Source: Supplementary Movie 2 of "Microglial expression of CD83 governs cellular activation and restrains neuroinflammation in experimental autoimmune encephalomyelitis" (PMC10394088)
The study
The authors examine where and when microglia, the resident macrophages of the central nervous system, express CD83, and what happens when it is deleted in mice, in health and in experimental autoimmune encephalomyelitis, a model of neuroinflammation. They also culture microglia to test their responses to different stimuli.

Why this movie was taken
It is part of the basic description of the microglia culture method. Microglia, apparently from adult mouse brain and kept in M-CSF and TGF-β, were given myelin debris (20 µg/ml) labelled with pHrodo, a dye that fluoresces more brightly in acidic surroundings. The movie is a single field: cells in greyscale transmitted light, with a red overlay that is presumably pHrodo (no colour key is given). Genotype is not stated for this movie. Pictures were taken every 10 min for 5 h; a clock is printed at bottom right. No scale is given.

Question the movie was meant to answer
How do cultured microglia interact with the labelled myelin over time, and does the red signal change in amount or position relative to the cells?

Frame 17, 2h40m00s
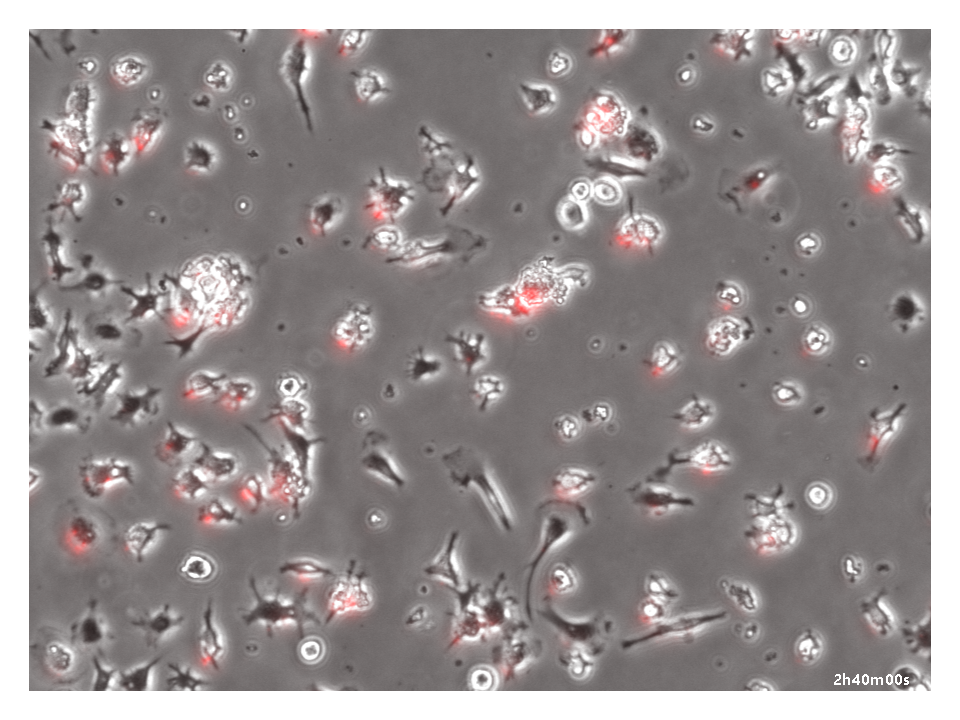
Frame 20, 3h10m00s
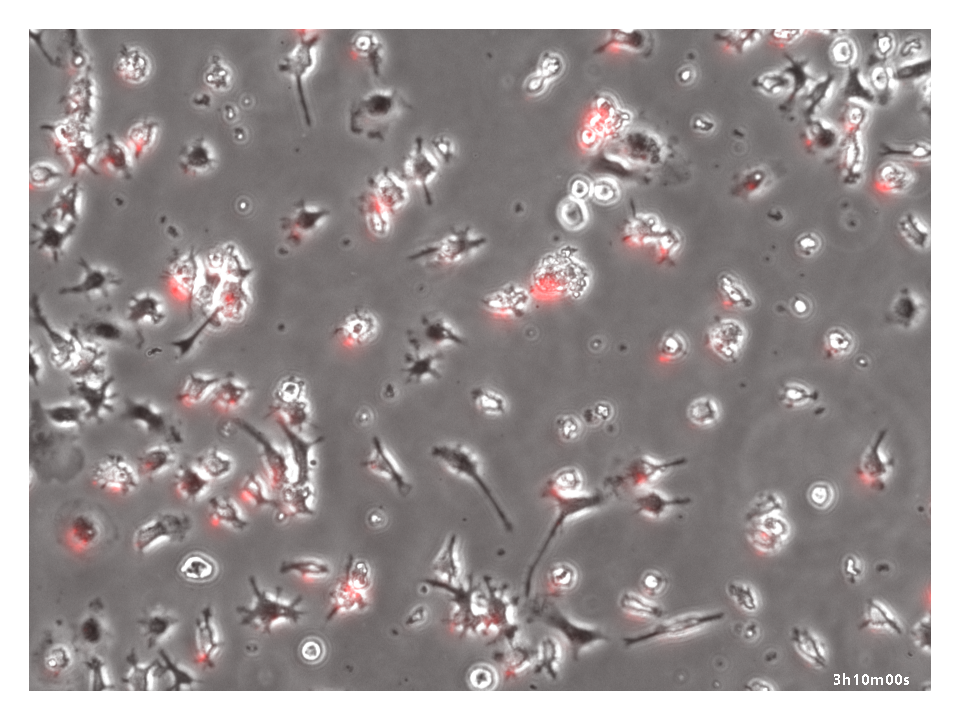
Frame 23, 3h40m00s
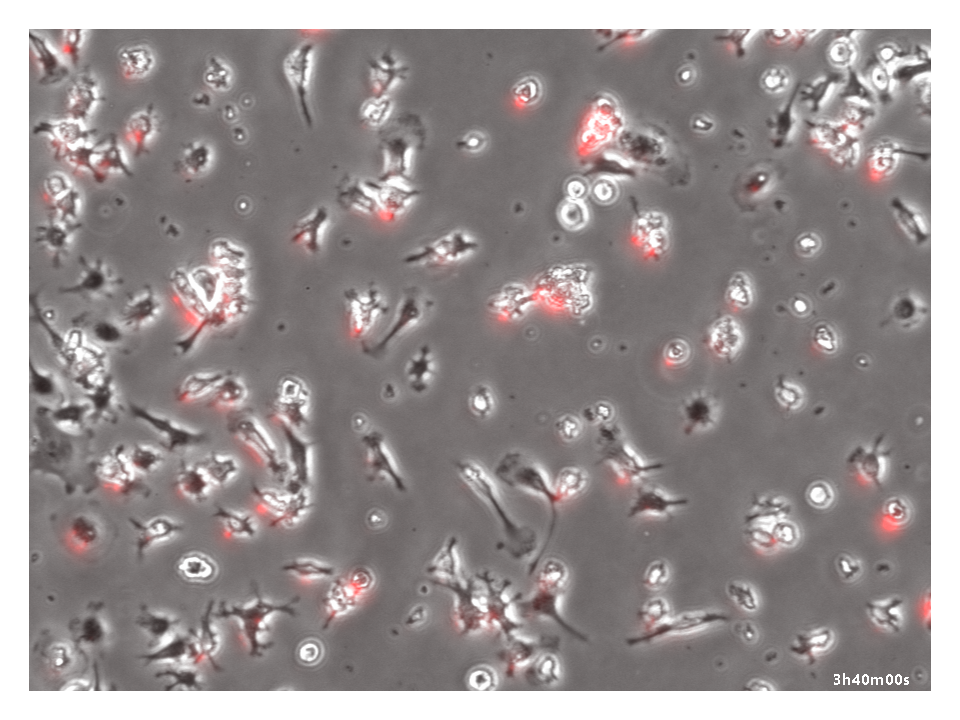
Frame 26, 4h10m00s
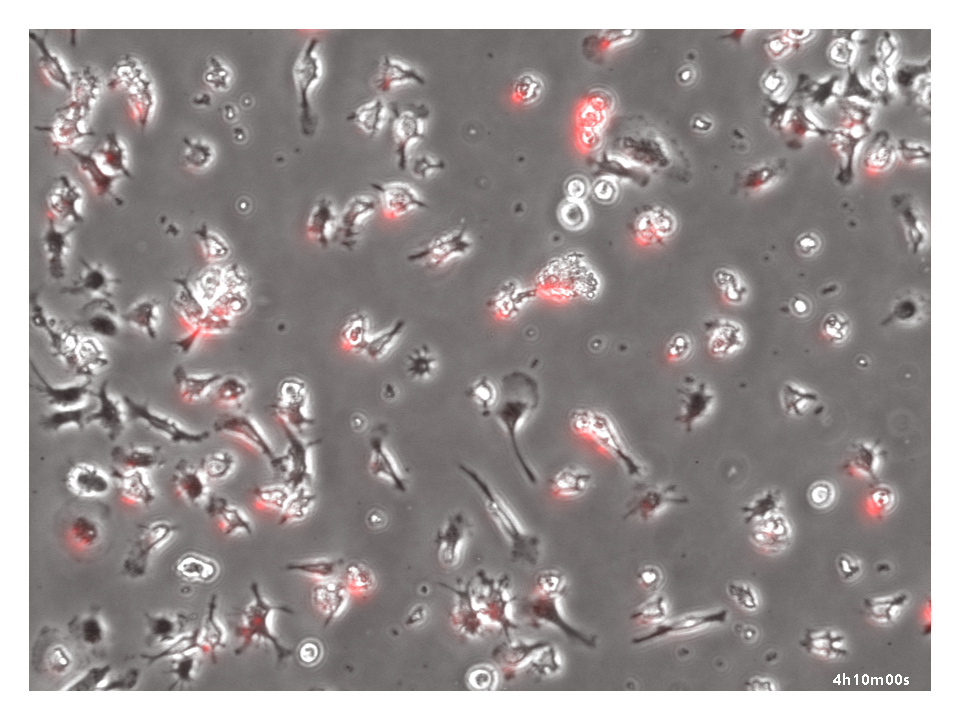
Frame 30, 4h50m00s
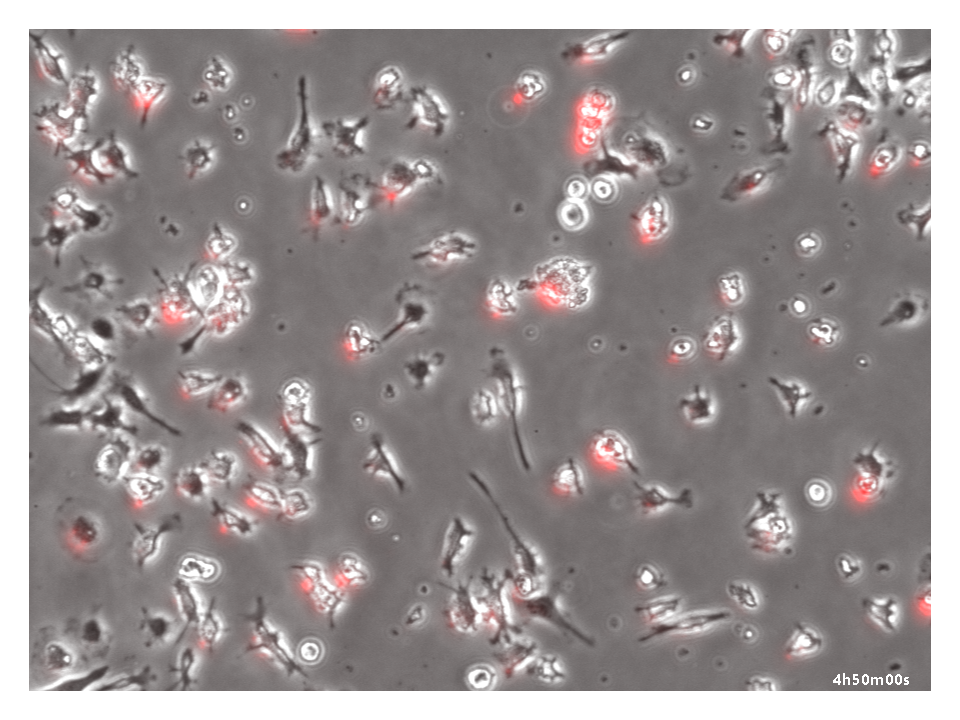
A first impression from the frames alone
An unlabelled microglial cell walks up to the central aggregate, joins it and is not seen to leave, yet pHrodo does not rise. Seen: an unlabelled, branched cell sits between the round cells and the aggregate at 2h20, touches the aggregate at 2h30 to 2h40, and has no separate outline by 2h50, when the mass is rounder and broader. The notes do not mention this arrival. Inference: the cell may have spread over or into the debris, so part of the later 'aggregate' could be a living cell. If so, the stalled pHrodo is not simple lack of cell contact; cells may cover this mass without enclosing or acidifying it. The main alternative is that the cell left toward the nearby labelled pair within one 10 min gap.

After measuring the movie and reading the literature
Unlabelled microglial cell joins a debris clump and stays
In one event, a brain immune cell with no visible myelin signal walks to a clump of myelin debris already held by another cell and apparently stays spread along its edge, where no new acid-dye signal is detected during the next two hours.

This is one event in one movie. Cell identity inside the clump, closed phagosomes and any rise in the clump's clipped centre cannot be tested here.

Microglia were fed myelin carrying a dye that brightens in acid. An unlabelled cell leaves a group of round cells, reaches a granular clump at 2h30 and lies along its edge at 2h40. It carries essentially no red. Its own outline then disappears. What it added mostly persists: the upper-right edge, largely empty before, stays filled to the end apart from a dip in frame 29, and the clump is larger and reaches further. Fine tips keep moving there. Escape to a nearby labelled pair is unlikely, since the pair already had two red spots and no cell is seen between them. A small blurred object elsewhere in one frame is probably debris. I put staying at 80%.

The red signal needs care. Red is invisible on white phase pixels, slides about 16 pixels relative to the cells, and is at display maximum in the clump's centre from 30 min. So nothing can be said about a rise in the centre. At the edge, the test works: most pixels are readable, a weak synthetic spot would be detected, and none appears. The clump's unclipped red is flat or slightly falling. Two other aggregates brighten on the same measure, which shows that it can rise, but already labelled cells contributed there, so they are not matched controls. The clump had merged with earlier cells as its red appeared; the idea that cells merely cover it without acidifying is not supported for its core.

On contact the clump moves 8 then 15 pixels towards the newcomer, in phase alone, while the earlier partner stays still. That is this clump's largest move, but 6 of 118 steps by other red cores are as large. Pulling is a guess; the partner may have let go.

The passages and figures opened in the source paper do not report this. Uptake is plotted only by flow cytometry at 90 min. The nearest opened paper describes digestion of oversized targets at acidic contacts; cargo sharing is known, and in zebrafish only the first microglial cell stays.

My judgement: a real but single late arrival on shared debris, mildly interesting, mechanism unknown. A membrane label, raw red data and faster frames would settle it.

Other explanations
1. Left towards the labelled pair between 2h40 and 2h50. Against: two red foci in the pair already by frames 16-17, the second body is red, rim gain persists. About 10%.
2. Left another way or floated off. Against: same rim measures. For: a small blurred dark body about 100 px to the right in frame 18 only, probably floating debris, and the frame 29 dip. About 10%.
3. No rise only because of display limits. True for the core, which cannot be judged. Rejected at the rim for spots of peak 50 or more; weaker or hidden signal remains possible. About 15% for the rim.
4. The newcomer touched another cell, or poorly labelled debris, so no acid signal was to be expected. Cannot be excluded and fits the main explanation; about 40%.
5. The shift of the mass is channel slip. Rejected: it is in phase alone.
6. The mass moved because the partner let go, or because cells inside it moved, not because the newcomer pulled. Cannot be excluded; other red cores make steps this large in 6 of 118 cases. About 65%.

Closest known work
Nearest opened: PMC12997214: microglia digest amyloid aggregates too large to swallow, in sealed acidic contacts. Same: phagocyte against an oversized target. Differs: here no new acid signal is detected at the newcomer's rim, and the target is myelin.
PMC8527836 (opened): overloaded microglia pass alpha-synuclein to naive ones. Same: a naive cell meeting loaded material. Differs: no transfer seen here.
PMC4553390 (opened): in zebrafish spinal cord only the first microglial cell stays at the lesion; others inspect and pass by. Here the latecomer appears to stay, in culture.
PMC4813320, PMC4878183 (abstracts only): macrophage digestion of aggregated LDL and dead adipocytes outside the cell. PMC8620345, PMC13277444 (abstracts only): myelin uptake assays.
Left as new: one filmed example of a late unlabelled cell staying on a shared myelin mass with no detectable signal of its own.

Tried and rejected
Two automatic outlines selected the whole field and their area and object tables are ignored. A third fragmented the mass; only its local red values are used. The final outline was checked by picture, but merges round cells with the pair in frames 14-18, so its object list is no escape test. The 27-28 template step (dx -18, correlation 0.43) was taken as a mismatch. The upper and left aggregates were first read as controls for joining cells; they only show that the measure can detect a rise, because already labelled cells contributed. The null for movement links red cores automatically and may contain mislinks or freely moving cells. Central box sums include part of the partner before frame 18.

